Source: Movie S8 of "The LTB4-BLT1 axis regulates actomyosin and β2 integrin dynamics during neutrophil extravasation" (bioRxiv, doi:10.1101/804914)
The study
The authors inject heat-killed E. coli bioparticles into the hind footpad of mice, transfer labelled neutrophils into the blood, film them in living anaesthetised animals by two-photon microscopy, and test the role of the lipid mediator LTB4 and how it passes between neutrophils.

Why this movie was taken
Wild-type neutrophils (green, CellTracker) and Alox5-/- neutrophils (red, CellTracker; cannot make LTB4) were co-injected into Alox5-/- mice. Only the wild-type cells were pre-treated, as labelled in five panels: top, vehicle (DMSO) and MK886 (blocks LTB4 production); bottom, GW4869 (printed GW4689; N-SMase inhibitor), Nexinhib20 (Rab27a inhibitor) and Exo1 (ER-Golgi transfer inhibitor). Top right is the colour key. Vessels are cyan (anti-CD31). Maximum projections of Z-stacks, about 2 h after inflammation; each panel has its own clock (min:sec) and runs about 20-22 min. Scale bars 50 µm.

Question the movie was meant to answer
How do the two neutrophil populations behave in and around the vessels, and does this differ with the pre-treatment of the wild-type cells?

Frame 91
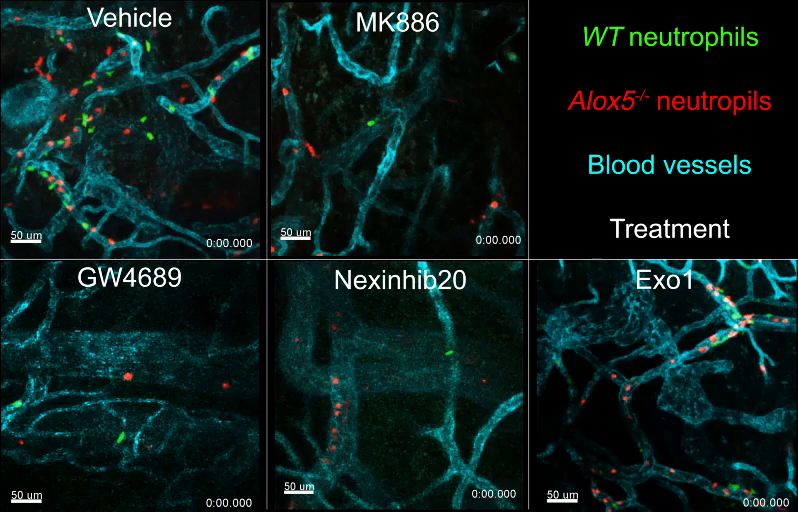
In the inflamed footpad, neutrophils leave the blood by slowing on activated endothelium, arresting, crawling and crossing the wall, usually in venules. Work elsewhere shows that neutrophils amplify this recruitment with LTB4, made by 5-lipoxygenase (Alox5) with its helper FLAP, the target of MK886, and sensed by neighbours through BLT1. Here neither the host nor the Alox5-/- neutrophils can make LTB4, though the latter should still respond to it, leaving the transferred wild-type cells as the main possible source. In cultured cells, losing Rab27a or N-SMase cuts LTB4 release in exosomes but not its synthesis [PMC8262914]. Blocking synthesis, N-SMase, Rab27a or ER-Golgi traffic therefore asks whether LTB4 must be exported in vesicles to act on both populations.

About two hours into inflammation, recruitment is already under way. With vehicle, many neutrophils of both genotypes line the CD31-labelled vessels, often intermingled, and several lie outside the vessel outlines, suggesting some have exited, although projection cannot prove depth. After MK886, GW4869 or Nexinhib20 few cells are present, wild-type cells especially. The row of Alox5-/- spots in one wide Nexinhib20 vessel could be several arrested cells, or a moving cell caught at successive depths. With Exo1, both types crowd a vessel junction and most remain vessel-associated. Differences in vessel type, local inflammation or cell delivery could contribute.

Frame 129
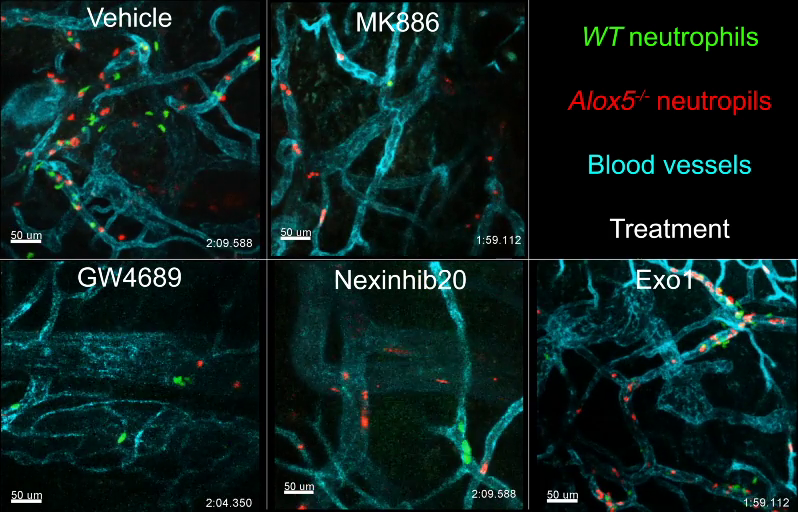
Time now separates flowing neutrophils from attached ones. With vehicle, both genotypes stay dense along the vessels and shift only gradually, as expected of arrested and crawling cells, while wild-type cells outside the outlines change shape and position. With Exo1, the mixed group at the vessel junction also persists, so these cells still hold to the endothelium.

After MK886 or Nexinhib20, most neutrophils are swept through: dotted or streaked trails of either genotype appear in one stack and are gone about 7 seconds later. Each trail is probably one or a few fast cells caught at successive Z planes. One Alox5-/- cell in the wide Nexinhib20 vessel does stay fixed at a branch for the whole interval, so arrest remains possible. With GW4869 few cells arrive, but several hold: one Alox5-/- cell leaves its site in the wide vessel after more than a minute, two others further along stay, two wild-type cells keep their places in small vessels, and another wild-type cell slows in the wide one.

Weak adhesion fits reduced LTB4 relay, but faster flow in these wider vessels could also explain it.

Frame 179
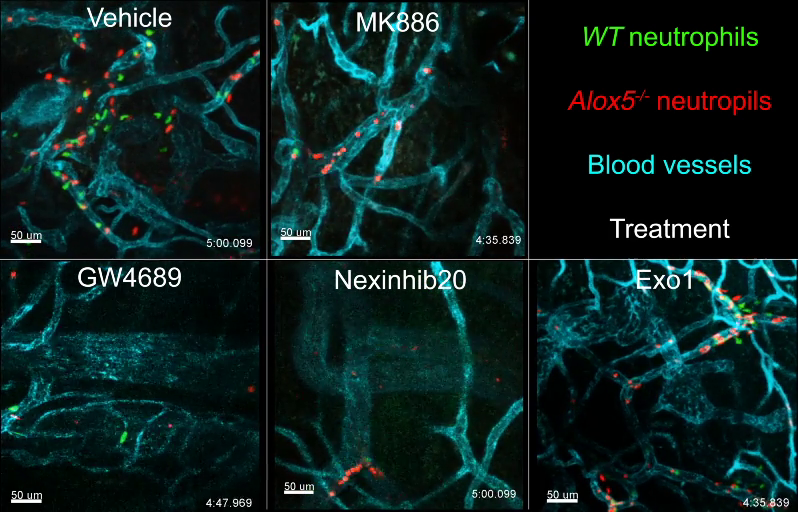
With vehicle, neutrophils of both genotypes keep crawling and gather together. Beside one vessel end, wild-type cells outside the outline draw closer to Alox5-/- cells, one of which moves roughly 40 µm to join them in under three minutes, a typical neutrophil crawling pace. Because the Alox5-/- cells cannot make LTB4, they may be following a wild-type signal, though bacterial or chemokine cues could do the same. With Exo1, the mixed group still holds at its junction.

After MK886 or Nexinhib20, bursts of Alox5-/- cells again cross the wide vessels and vanish. Attachment is weakened rather than lost: with MK886, an Alox5-/- cell lingers at a vessel loop, where a wild-type cell appears beside it. With Nexinhib20, the Alox5-/- cell fixed at the wide-vessel branch holds for nearly four minutes in all, then leaves, whereas a stretched wild-type cell in a narrow vessel is gone within 7 seconds. With GW4869, two wild-type cells stay in small vessels. In the wide vessel the wild-type cell leaves within half a minute and one Alox5-/- cell after another minute or two, while a second Alox5-/- cell keeps its place throughout, so a few firm attachments survive there.

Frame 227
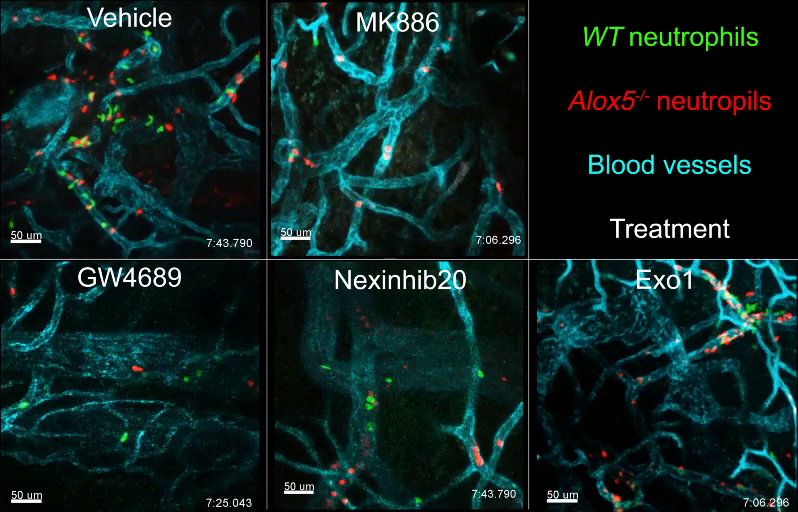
With vehicle, neutrophils that seem to have left the blood are now clustering. Wild-type cells outside the vessel outlines stretch, curve and draw into a tighter group, with Alox5-/- cells nearby, while both genotypes still line the adjoining vessel. Elongated cells shifting over minutes suggest crawling, perhaps toward LTB4 from the wild-type cells, though bacterial cues remain possible. With Exo1, the group still crowds its junction, but wild-type and Alox5-/- cells now also sit beside the outlines there, and a few Alox5-/- cells lie in gaps between other vessels. Blocking ER-Golgi transfer seems to leave both holding and the first steps of exit intact.

With Nexinhib20, wild-type and Alox5-/- cells repeatedly stream through the same wide vessels, and cells in the narrower branches also come and go. Plenty of cells arrive, which argues against poor delivery; retention is the limiting step, through weak adhesion or fast flow. With MK886, bursts of both genotypes also clear, yet a few Alox5-/- cells and one wild-type cell stay at the loop. With GW4869, two wild-type cells stay in small vessels, one Alox5-/- cell holds in another, and a few of both genotypes appear in the wide vessel, perhaps slowing.

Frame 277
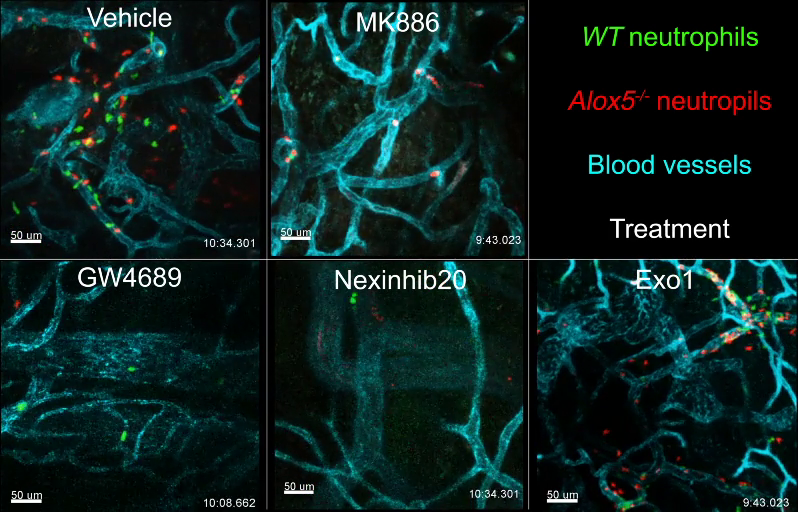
With vehicle, the neutrophils behave as a crawling, persistently recruited population. Both genotypes keep lining the vessel while cells outside its outline rearrange, but the wild-type group I described as tightening has loosened, with Alox5-/- cells interspersed. This looks more like local searching within a shared zone than steady swarming toward one point; an LTB4 cue remains possible but unproven. With Exo1, exit continues: more wild-type and Alox5-/- cells lie beside the junction, and one Alox5-/- cell crosses about 35 µm of a gap between vessels, a normal tissue-crawling pace, while many cells still hold inside.

With Nexinhib20, separate trains of wild-type and then Alox5-/- cells race through the wide vessels, and Alox5-/- cells in the narrow branch are replaced from stack to stack until the vessels are almost empty, so contact does not become firm arrest. With MK886, trains of both genotypes also clear, although Alox5-/- cells and a wild-type cell remain at the vessel loop. With GW4869, several cells in the wide vessel left and Alox5-/- cells pass through quickly, but one wild-type cell settled there about 8:30 and is still attached, as are the small-vessel cells. Genotype alone therefore does not decide retention.

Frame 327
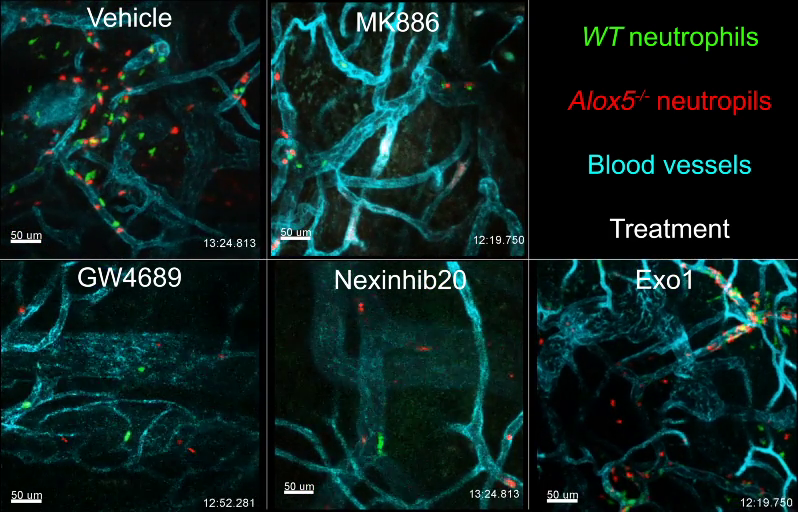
With vehicle, neutrophils of both genotypes still line the vessels, but the wild-type cells outside the outlines are now spread more widely. They remain elongated and change position over minutes, so they appear to be crawling through the tissue rather than converging on one focus. With Exo1, many cells still hold at the junction, but exit goes on: wild-type and Alox5-/- cells lie beyond the outlines, and two Alox5-/- cells migrate across the gap between vessels, one by roughly 50 µm in under three minutes. Cells without their own LTB4 thus appear to leave and crawl beside Exo1-treated wild-type cells.

With Nexinhib20, trains of both genotypes keep crossing the wide vessels. Large wild-type cells appear there and are gone within about 7 seconds, so contact still fails to become lasting arrest. With MK886, a burst of cells also clears, while Alox5-/- cells persist at the loop beside a wild-type cell. A nearby vessel whitens in several channels for about a minute, perhaps from stalled blood or platelets rather than neutrophils. With GW4869, the small-vessel wild-type cells stay, and the one in the wide vessel creeps about 15 µm, slow crawling rather than rolling, so some adhesion survives.

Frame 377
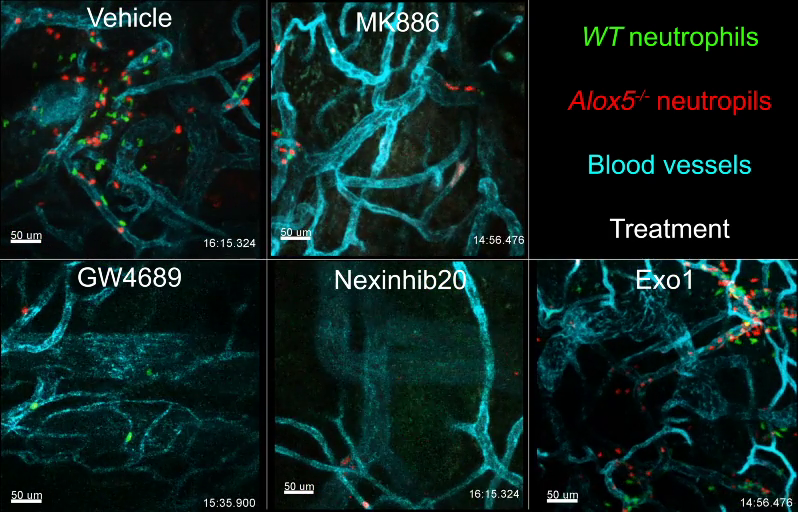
With vehicle, neutrophils of both genotypes still hold to the vessels and crawl beyond them. The wild-type cells outside the outlines keep much the same shape and pace as before, while Alox5-/- cells remain among them without converging on one point. With Exo1, neutrophils keep leaving: the junction is still lined, but wild-type and Alox5-/- cells now stand all around it, and others are scattered between the vessels near a second loop. A focus shift changes which vessels show, but individual cells could be followed across the gaps, so exit is the likelier reading.

With Nexinhib20, trains of both genotypes cross the wide vessels again and again, then leave them nearly empty. Alox5-/- cells and a large wild-type cell in the narrower branch also clear, so delivery continues but retention fails. With MK886, bursts pass while Alox5-/- cells and a wild-type cell stay at the loop. The nearby whitened vessel cleared within about half a minute, having been bright for over a minute; a brief stall of flow would fit, but its contents are unlabelled. With GW4869, the small-vessel wild-type cells remain, while the wide-vessel one is a little fainter and has crept roughly another 15 µm.

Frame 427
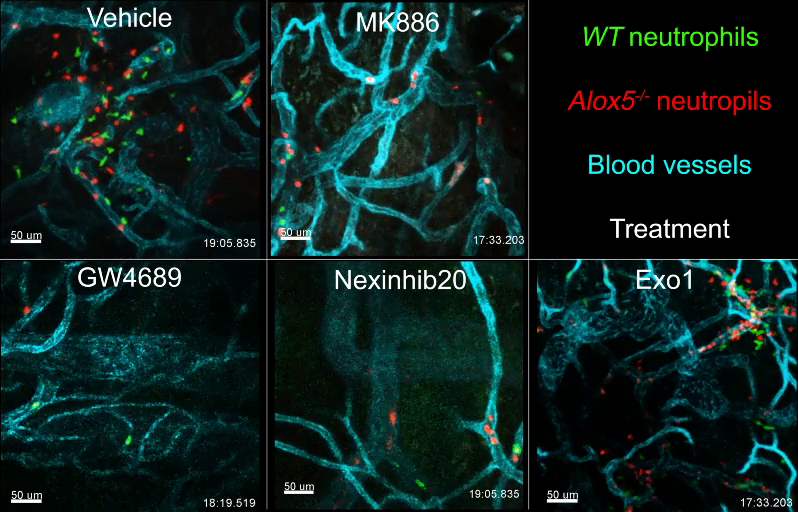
With vehicle, neutrophils of both genotypes still hold along the vessels. Wild-type cells outside the outlines stay elongated, and two of them crawl through the tissue between neighbouring vessels toward a short side vessel where Alox5-/- and wild-type cells are clustered. With Exo1, the junction remains crowded inside while more Alox5-/- cells and a group of wild-type cells lie just outside it, so exit continues even as new or remaining cells keep the vessel filled.

With Nexinhib20, strings of wild-type and Alox5-/- cells keep crossing the wide vessels, each usually gone by the next stack, about 7 seconds later. Alox5-/- cells also reach the narrow branch point, clear and are replaced, so the cells there now are probably new arrivals rather than a growing adherent group. With MK886, cells of both genotypes come and go, though Alox5-/- cells and a wild-type cell remain at the loop and another Alox5-/- cell holds a junction elsewhere. With GW4869, the wide-vessel wild-type cell disappears after holding for more than eight minutes, by detaching or by moving out of the imaged depth, while wild-type cells in the small vessels and one Alox5-/- cell stay. Low shear or a snug fit there may help hold them without a strong LTB4 relay.

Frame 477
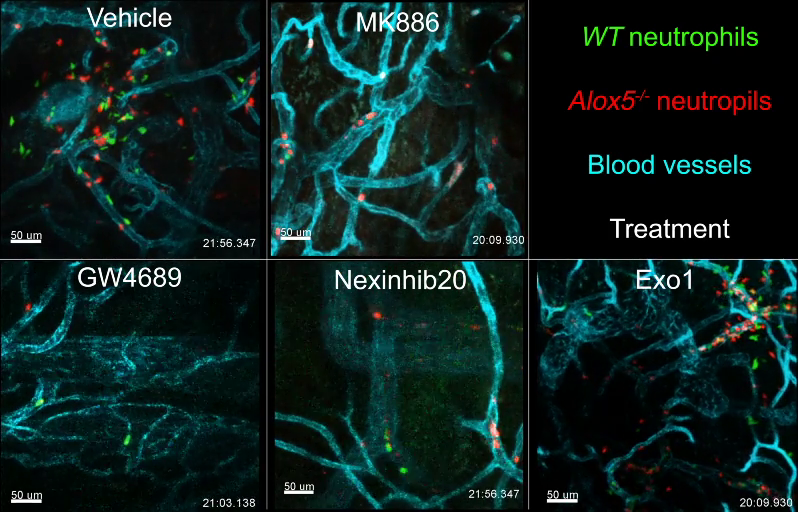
With vehicle, neutrophils of both genotypes remain attached along the vessels. Two elongated wild-type cells crawl up to a mixed cluster on a short side vessel and press against it by about 21:30, so local gathering occurs even though other wild-type cells stay dispersed. With Exo1, cells still line the junction, while wild-type and Alox5-/- cells spread further from it.

With Nexinhib20, Alox5-/- cells fill the wide vessel and clear, then wild-type and more Alox5-/- cells pass in turn. The narrow branch point empties and refills, confirming turnover there. With MK886, bursts of Alox5-/- cells string along the larger vessel for over a minute, but their positions change in every stack, so this is repeated passage rather than holding; cells stay only at the loop and a few junctions. With GW4869, Alox5-/- cells flash through the wide vessel while two wild-type cells and one Alox5-/- cell stay in smaller vessels.

Alox5-/- cells are scarce or poorly held in the same panels as the wild-type cells, although only the latter were treated. This fits a shared LTB4 signal released through N-SMase- and Rab27a-dependent vesicles rather than ER-Golgi transfer. Single fields with unmatched vessels and flow cannot prove it.

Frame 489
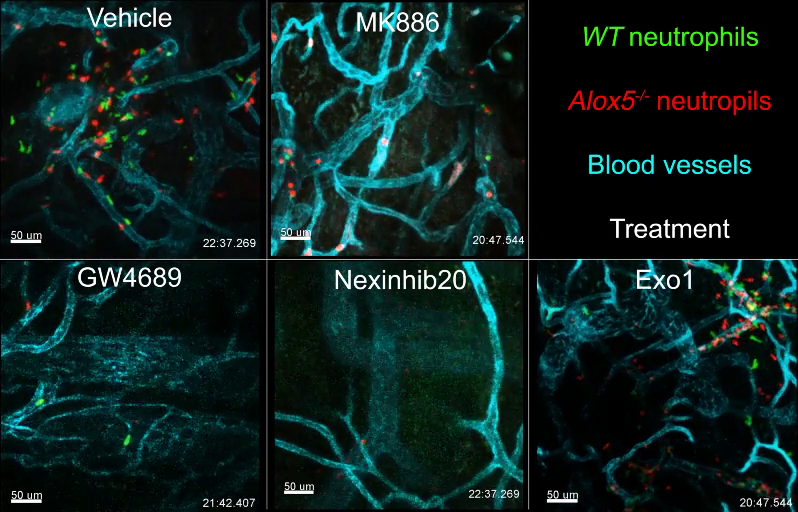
Over the next 40 seconds, neutrophil behaviour splits as before between holding and being swept through. With vehicle, both genotypes barely shift along the vessels and the mixed cluster on the side vessel holds together. With Exo1, cells still line the junction while others lie around it in the tissue, as expected of a population that both adheres and exits.

With Nexinhib20, the Alox5-/- cells at the branch of the narrower vessel vanish within seconds. Wild-type cells, then strings of Alox5-/- cells and a wild-type train cross the wide vessel, which ends empty. Only one small Alox5-/- cell seems to remain at a side branch, so arrest is rare rather than impossible.

With MK886, an Alox5-/- cell that had held a vessel junction for almost a minute disappears after 20:35, probably by detaching, while those at the loop stay beside a wild-type cell. Adhesions therefore form but often fail to stabilise, consistent with weak LTB4-driven integrin activation, which is not measured here. With GW4869, the small-vessel wild-type cells and one Alox5-/- cell stay put.

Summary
Neutrophils leave inflamed vessels by arresting on endothelium, crawling and crossing the wall. Elsewhere, LTB4 from neutrophils has been shown to reinforce recruitment of neighbours. Here only the transferred wild-type cells should be able to make it. With vehicle, both genotypes lined the vessels at 0:00, and by 13:24 more wild-type cells crawled beyond the outlines; late on, two joined a mixed cluster on a side vessel (about 21:30). With Exo1, cells held one junction throughout, but from about 7:06 both genotypes also appeared outside it in growing numbers. One Alox5-/- cell crawled some 80 µm across a gap between vessels by 12:19, though projection cannot prove depth.

With Nexinhib20, both genotypes repeatedly crossed wide vessels, usually gone by the next stack about 7 seconds later. With MK886, cells also streamed through (4:35), but a small, mostly Alox5-/- group built up at one loop, where one wild-type cell stayed about 17 minutes. With GW4869 few cells arrived, yet several held: two wild-type cells in small vessels for the whole movie, one in the wide vessel for over eight minutes, and a few Alox5-/- cells.

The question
The movie answers partly. Behaviour differed more between treatments than between genotypes. The share of labelled spots still within about 7 µm one stack later was 96-97% with vehicle, about 90% with Exo1, 61% (Alox5-/-) and 86% (wild-type) with GW4869, 46% and 59% with MK886, and 16% and 2% with Nexinhib20. Trails of several spots per cell lower these values, and fixed spots or chance overlap, about 20% with MK886, raise some. So with vehicle and Exo1 both populations were retained and probably exited; with MK886 and Nexinhib20 most were swept through; with GW4869 the deficit was mainly in number, less in holding. Only wild-type cells were treated, so poor recruitment of both fits wild-type LTB4 supporting both through an N-SMase- and Rab27a-dependent route that does not need Exo1-sensitive traffic. In cultured cells, losing either protein cuts LTB4 release [PMC8262914]. Each condition is one field, and vessel width, flow, delivery and local inflammation are unmatched. LTB4 and vesicles are not visible, and Rab27a inhibition may also act through granule release.

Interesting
1. With GW4869, a wild-type cell in a small vessel barely moved for about 21 minutes. It may have arrested without crawling, or be wedged in a narrow lumen. Its immobility is clear, the cause is not. Flow tracers and integrin-blocking antibodies could separate these.

2. Retained cells concentrated at particular sites: the Exo1 junction and the MK886 loop. Such sites could have low shear, or nearby macrophages presenting chemokines. I am moderately sure of the pattern but unsure of the cause. In a companion movie of Alox5-/- cells alone in Alox5-/- hosts, a few also held for minutes, so some attachment does not need neutrophil LTB4. Mapping flow, ICAM-1 and macrophages across many fields would test it.

3. Fast trains often contained one genotype (Nexinhib20 at 5:00, MK886 at 4:35). Probably each is one or a few cells recorded at successive Z planes, but same-genotype cells could travel together. If the former, spot spacing gives speed and counting spots overstates cell number. Fast single-plane imaging would decide, and would show whether passing cells roll or flow freely.

